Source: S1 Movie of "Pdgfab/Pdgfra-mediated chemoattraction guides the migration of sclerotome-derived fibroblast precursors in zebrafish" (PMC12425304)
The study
The authors use live imaging and mutants in zebrafish embryos to ask what part the receptor Pdgfra plays in the behaviour of cells from the sclerotome, a part of the somite that gives rise to fibroblasts.

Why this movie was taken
It compares the same reporter in three genotypes, shown side by side and labelled: pdgfra+/+ (left), pdgfra mRFP/+ (middle) and pdgfra mRFP/mRFP (right). The mRFP allele is a gene-trap insertion predicted to make a secreted, truncated Pdgfra fused to mRFP, without the transmembrane and kinase domains; this fusion may add red signal of its own. Sclerotome cells and their descendants are labelled by nkx3.1:Gal4; UAS:NTR-mCherry, shown in white on black. The trunk above the yolk extension was imaged as confocal z-stacks from 22 hours post-fertilization, every 17 min for 14 h. The printed clock (hh:mm) starts at 00:00 at 22 hpf. The paper describes sclerotome domains in the dorsal and ventral parts of each somite; orientation is not labelled in the frames. Scale bar 100 µm.

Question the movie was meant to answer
Where are the labelled cells over time, and does this differ between the three genotypes?

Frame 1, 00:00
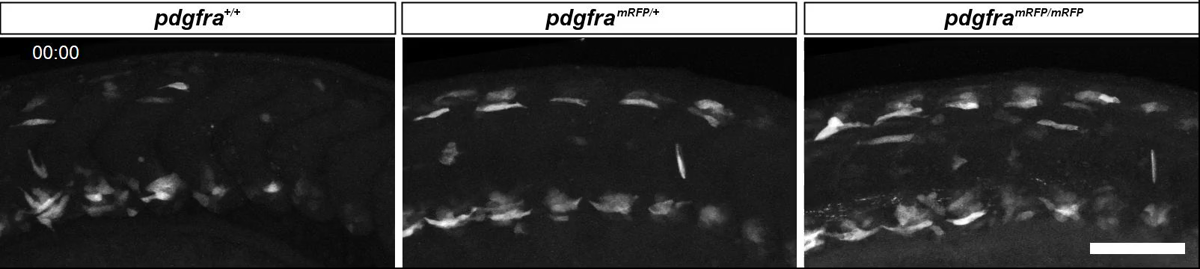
The sclerotome is the part of each somite that supplies the trunk's fibroblasts. In zebrafish, other work shows that sclerotome cells leave compact dorsal and ventral domains and migrate around the notochord and neural tube and between muscle blocks, becoming tenocytes, perivascular cells and other fibroblasts. Pdgfra is a receptor tyrosine kinase that converts PDGF ligand binding into signals that often guide migration. The mRFP allele should lack the membrane anchor and kinase, so homozygotes test whether these cells can disperse without that signalling.

At 22 hpf most labelled cells still sit near their domains of origin in all three embryos. Ventral clusters repeat somite by somite just above the yolk extension, and a sparser dorsal row lies near the back. Toward one end, probably posterior, where somites are younger, the ventral clusters are rounder and dimmer; toward the other, cells are spread and angular, suggesting that they have begun to move.

The territory between the domains is nearly empty. The thin, upright cell there in the heterozygote, with a similar one in the homozygote, could be an early migrant, but one frame cannot establish its origin. The wild type has fewer dorsal labelled cells, perhaps from mosaic Gal4 expression or slight staging differences, so each embryo is best compared with its own start.

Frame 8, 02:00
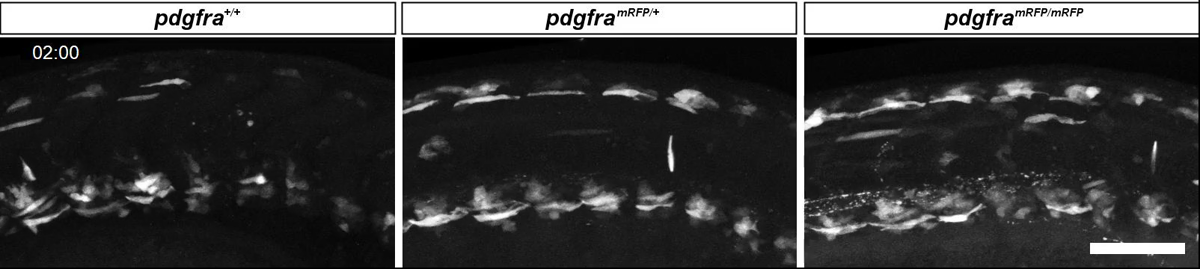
Sclerotome cells are still mostly at their source in all three genotypes: the ventral clusters brighten and spread, but few cells have entered the space around the notochord. The more posterior clusters have caught up most, consistent with younger somites accumulating mCherry. In the wild type, several clusters, including mid-trunk ones, have stretched dorsally, perhaps the start of exit, but two hours is too early to call a genotype difference.

The thin upright cells in the heterozygote and homozygote hardly move, which weakens my earlier suggestion that they are early migrants. The straight, somite-length cells beneath the dorsal row are probably muscle fibres; this line is known to label a few (PMC6235400).

In the homozygote, puncta lining the dorsal side of the ventral clusters become brighter and more numerous, and a faint upright string appears above them. They are much smaller than cells, so they probably report the Pdgfra-mRFP fusion, in secretory vesicles or taken up by neighbouring cells, rather than migrating sclerotome. Wild-type specks cannot be this fusion. Several come from one small labelled cell between the domains, which is intact at 01:08, thin and ragged at 01:25 and in pieces by 01:42; it probably died.

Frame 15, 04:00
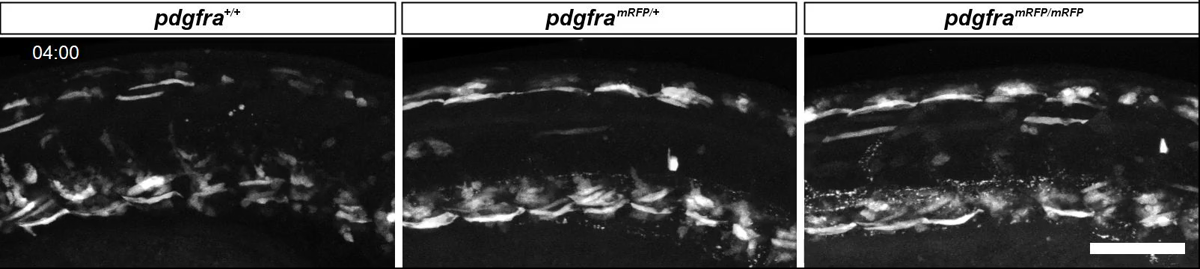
Ventral sclerotome cells are beginning to leave their domains, most clearly in the wild type. There, dim, irregular cells and processes reach dorsally from most anterior and mid-trunk clusters into the previously empty space, recognisable from about 02:50 and distinct by 04:00. This strengthens the earlier hint of exit. The heterozygote shows only short dorsal extensions, and the homozygote's clusters brighten without a comparable advance. That fits a need for Pdgfra signalling, but a delay or slight staging difference could still look the same.

A fine line of puncta above the heterozygote's ventral clusters, only just visible at 02:00, becomes clear, though weaker than in the homozygote. This apparent dose dependence supports the Pdgfra-mRFP reading.

In posterior heterozygote somites, rounded clusters resolve into a more rounded dorsal group and elongated cells along the ventral edge, the latter perhaps reporter-carrying muscle fibres. The isolated upright cells in both mRFP carriers shorten into compact drops without relocating, probably by retracting or rounding up; their identity and fate remain unclear.

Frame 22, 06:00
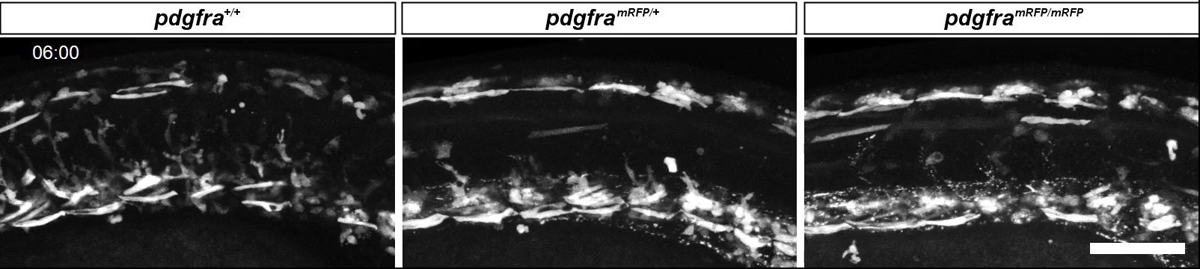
Wild-type sclerotome cells have moved from first exit to dispersal. Branched cells with thin leading processes now thread through the space between the domains along most of the trunk, though much of it is still open, and some appear separate from the ventral clusters. One migrant rounds up at 04:34, stretches again by 04:51 and is followed by two small branched bodies, which suggests that cells divide while travelling, as tracing in this line found (PMC6235400).

Heterozygous cells follow on a smaller scale, with several ventral clusters sending forked protrusions dorsally. Two posterior neighbours extend in order of age, but an older anterior cluster starts only around 05:00, after mid-trunk ones, so somite age alone does not set the time of exit. The later start makes delay, from halved receptor dose or staging, a plausible explanation.

Homozygous clusters still send no comparable cells dorsally. A dim, stalked cell above a posterior cluster brightens without climbing, and new dotted strings appear more posteriorly, probably Pdgfra-mRFP around or inside other cells. An irregular labelled cell travels posteriorly over the yolk extension, but similar ones appear in the other two embryos by 04:51, so it is probably a wandering macrophage rather than evidence that mutant sclerotome can move.

The homozygote's isolated cell becomes irregular again, so its earlier rounding was not a terminal collapse.

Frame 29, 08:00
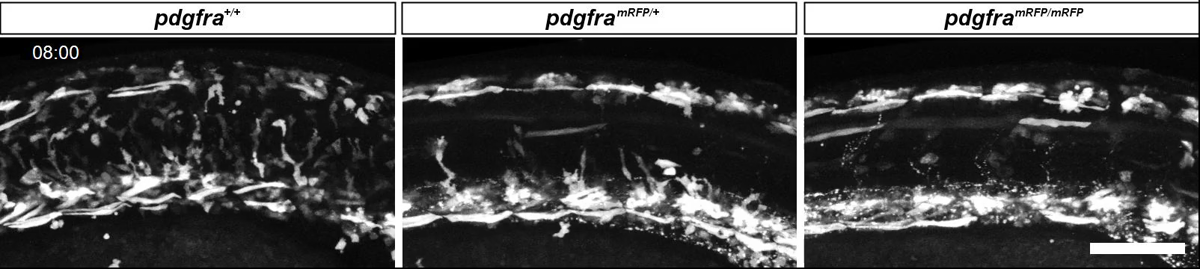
Wild-type sclerotome cells now form a loose network across nearly the whole height between the dorsal and ventral domains. Slender, branched cells reach close to the dorsal row, and posterior somites catch up strongly. The dorsal domain contributes too: one of its cells extends ventrally from about 06:00 until its tip nears the top of a ventral column by 07:43-08:00.

Heterozygous cells advance too, but sparsely. A few thin cells rise from successive ventral clusters and stop short of the dorsal row, while posterior clusters branch and arch toward one another. Their steady progress fits a delay, though fewer cells may also be leaving. In the anterior column, two neighbouring cells round up together at 07:08 and stretch again by 07:25, perhaps dividing, although daughters are not resolved. The bright isolated cell separates into two bodies around 07:00; division is possible, but two adjoining cells sliding apart would look similar.

Homozygous ventral clusters brighten yet still send out no comparable cells, so the gap now looks less like staging alone. By 08:00 one posterior dorsal group has begun to put out short ventral spikes. Irregular cells over the yolk extension change position and shape between time points and occur in all three embryos, which fits wandering macrophages and means they need not carry the mRFP allele.

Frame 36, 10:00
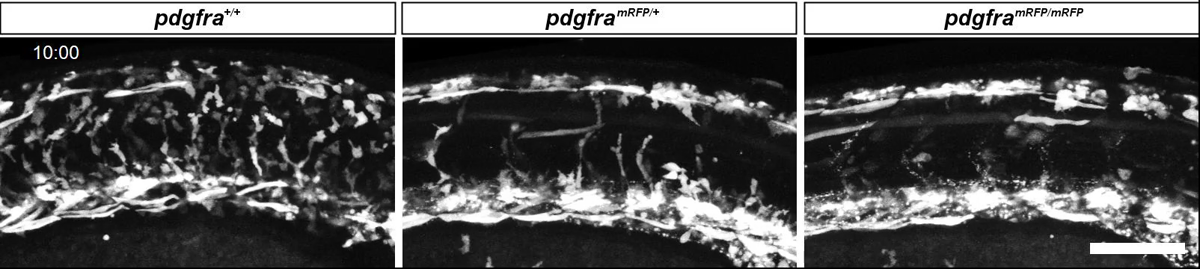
Heterozygous sclerotome cells now bridge the trunk in places, and the bridges are built from both ends. In mid-trunk, a thin process from the dorsal domain grows down to the end of the horizontal fibre by about 08:20, before the ventral cell below climbs to that level around 09:08; together they form a continuous column by 10:00. More anteriorly, another process descends from the dorsal row from about 08:30 toward a rising ventral cell. The columns are spaced roughly one per somite, perhaps following somite boundaries or intersegmental vessels. Fewer cells cross than in the wild type, whose network brightens and fills further, so reduced receptor dose may limit numbers as well as timing.

Homozygous cells start to protrude from both domains without dispersing. Dorsal groups in three somites show short ventral spikes by 08:34, and from about 09:25 a ventral cluster sends a short process into the base of a dotted string and holds it to 10:00. Protrusion is therefore not abolished. The strings keep their place in the trunk, about 70 µm or one somite apart, which suggests secreted Pdgfra-mRFP held on or taken up by a segmental structure, possibly vessels, rather than migrating cells.

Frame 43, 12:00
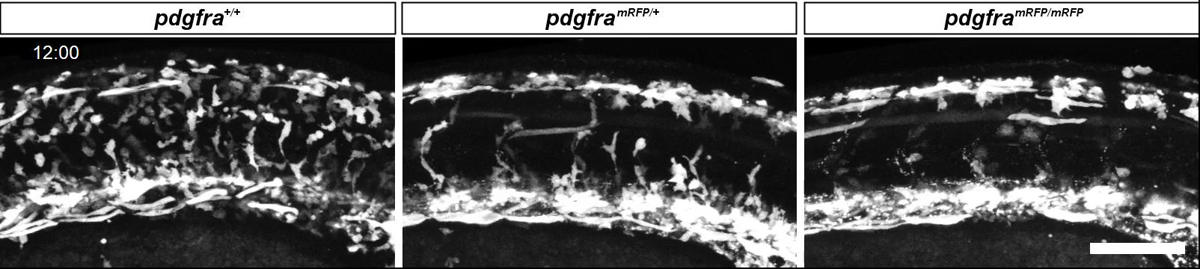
Homozygous sclerotome cells now make a late, limited attempt to leave. At the bases of two neighbouring dotted strings, ventral cells hold processes above their clusters; one thickens and climbs to roughly a third of the gap by 12:00, while the other stays short. Dorsal groups in at least three somites lengthen their spikes into branched ventral protrusions. Without full-length Pdgfra, cells can still protrude from both domains but advance little. Because the ventral processes follow the puncta, the strings may mark a route that sclerotome cells normally use, or thin processes already lying along it.

Heterozygous cells nearly complete a second crossing, as the anterior ventral cell stretches up to the process descending from the dorsal row. The upright cells in the posterior somites keep rising. In one mid-trunk column the upper cell gathers into a round body above a thin tail at 11:43-12:00, perhaps rounding for division or pulling its rear forward; no division is seen.

Wild-type cells already occupy most of the trunk and mostly rearrange locally. Their network still thickens, but more slowly than in the previous two hours, while the mutants remain far behind.

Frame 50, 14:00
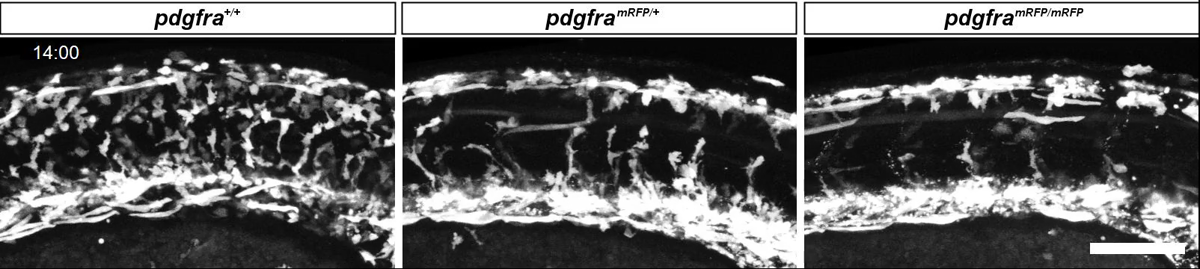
Homozygous sclerotome cells make their furthest advance so far. The ventral process I followed earlier becomes a branched cell body on a thin stalk, reaching about halfway up the gap by 14:00. Its neighbour, short at 12:00, lengthens along the next string into an upright cell more than a third of the way up by 13:08, and from then a thinner process rises at a third string, more posteriorly. The dorsal protrusions persist and branch without crossing. Some cells can therefore climb without full-length Pdgfra; the lasting defect is in how many leave, when and how far. Pdgfra probably promotes efficient exit, with other cues supporting limited movement.

In the heterozygote, the cell that was round at 12:00 is elongated again by 12:17, so it had not collapsed; its column later separates, by 13:08, into a compact upper body and a branched cell below. A different cell in the next column anteriorly rounds fully at 12:34 and is elongated again by 12:51. Such brief rounding favours division in the second cell, but without a nuclear marker neither case is proved. Other cells lengthen and branch, but the columns stay sparse.

Wild-type cells keep rearranging and thicken their network. The final ranking, wild type well ahead of heterozygote and homozygote last, fits dose-sensitive dispersal, with one embryo per genotype shown.

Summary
The sclerotome seeds trunk fibroblasts by releasing cells from compact somite domains into the space around the axial organs. PDGF signalling through Pdgfra is a candidate cue for this release. At 00:00, labelled cells sit mainly in ventral and sparser dorsal groups in all three embryos. Wild-type ventral cells extend dorsally by 04:00, are dispersing along most of the trunk by 06:00 and form a branched network across it by 08:00, with some dorsal cells extending to meet them. The network then thickens, more slowly after about 10:00, as cells rearrange. Heterozygous cells start later and form sparse, roughly segmental columns; at least two are bridged by ventral cells rising to meet processes that descend from the dorsal row between 08:00 and 12:00. Homozygous cells stay in their domains until short dorsal spikes appear at about 08:00 and ventral processes at about 09:25; by 14:00 a few ventral cells reach a third to a half of the way up the gap. Signal rises in the domains of all genotypes, so failed dispersal is not simply failed reporter expression. Puncta in both mRFP carriers probably report the Pdgfra-mRFP fusion rather than small migrating cells.

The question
Labelled cells begin in the dorsal and ventral domains in every genotype, and their later distribution clearly differs. Wild-type cells fill the intervening trunk, heterozygous cells occupy it sparsely, and homozygous cells stay largely in their domains. The 04:00 frame shows the first difference, 08:00 a clear contrast among all three, and 14:00 that neither mutant catches up during the movie, although the heterozygote is still gaining cells. By then labelled cells cover about 38% of the mid-trunk gap in the wild type, 20% in the heterozygote and 10% in the homozygote; the last value includes some stationary cells, and brightening of the reporter adds to all three. The answer is clear for these three embryos but partial for the role of Pdgfra: there is one embryo per genotype, starting labels differ, and projected stacks hide depth. The movie cannot separate failed exit from poor guidance, survival or proliferation.

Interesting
First, one mRFP allele accompanies markedly reduced dispersal, although heterozygotes of a pdgfra-mRFP gene-trap line showed no visible abnormality at 96 hpf (PMC5374395). Early dispersal may be more dose-sensitive than final form, half the receptor may be insufficient, or the fragment may trap PDGF and act dominantly. The difference is clear here, its cause uncertain; compare heterozygotes for a protein-null allele and express the fragment in wild type. The paper's movie of pdgfab mutants, which lack a ligand, shows a similarly sparse gap in homozygotes, which supports the pathway but does not settle the dose question.

Second, dotted strings in the homozygote recur about every 70 µm, roughly once per somite, and late cells climb along some of them. The fusion may collect on vessels, somite boundaries or fine cell processes that also serve as a route. Vessels are probably not essential, since sclerotome cells populate the trunk without intersegmental vessels (PMC7644104). I am fairly confident of the spacing, not of the structure; image the mRFP alone with vessel, boundary and membrane markers.

Third, elongated, probably muscle-fibre cells appear in all genotypes, while branched cells fail to spread in homozygotes. This reporter is known to label some muscle fibres (PMC6235400), so Pdgfra may be needed for fibroblast dispersal but not for these fibres. Confidence is moderate; use muscle markers, lineage tracing and wild-type-to-mutant transplants to test identity and cell autonomy.

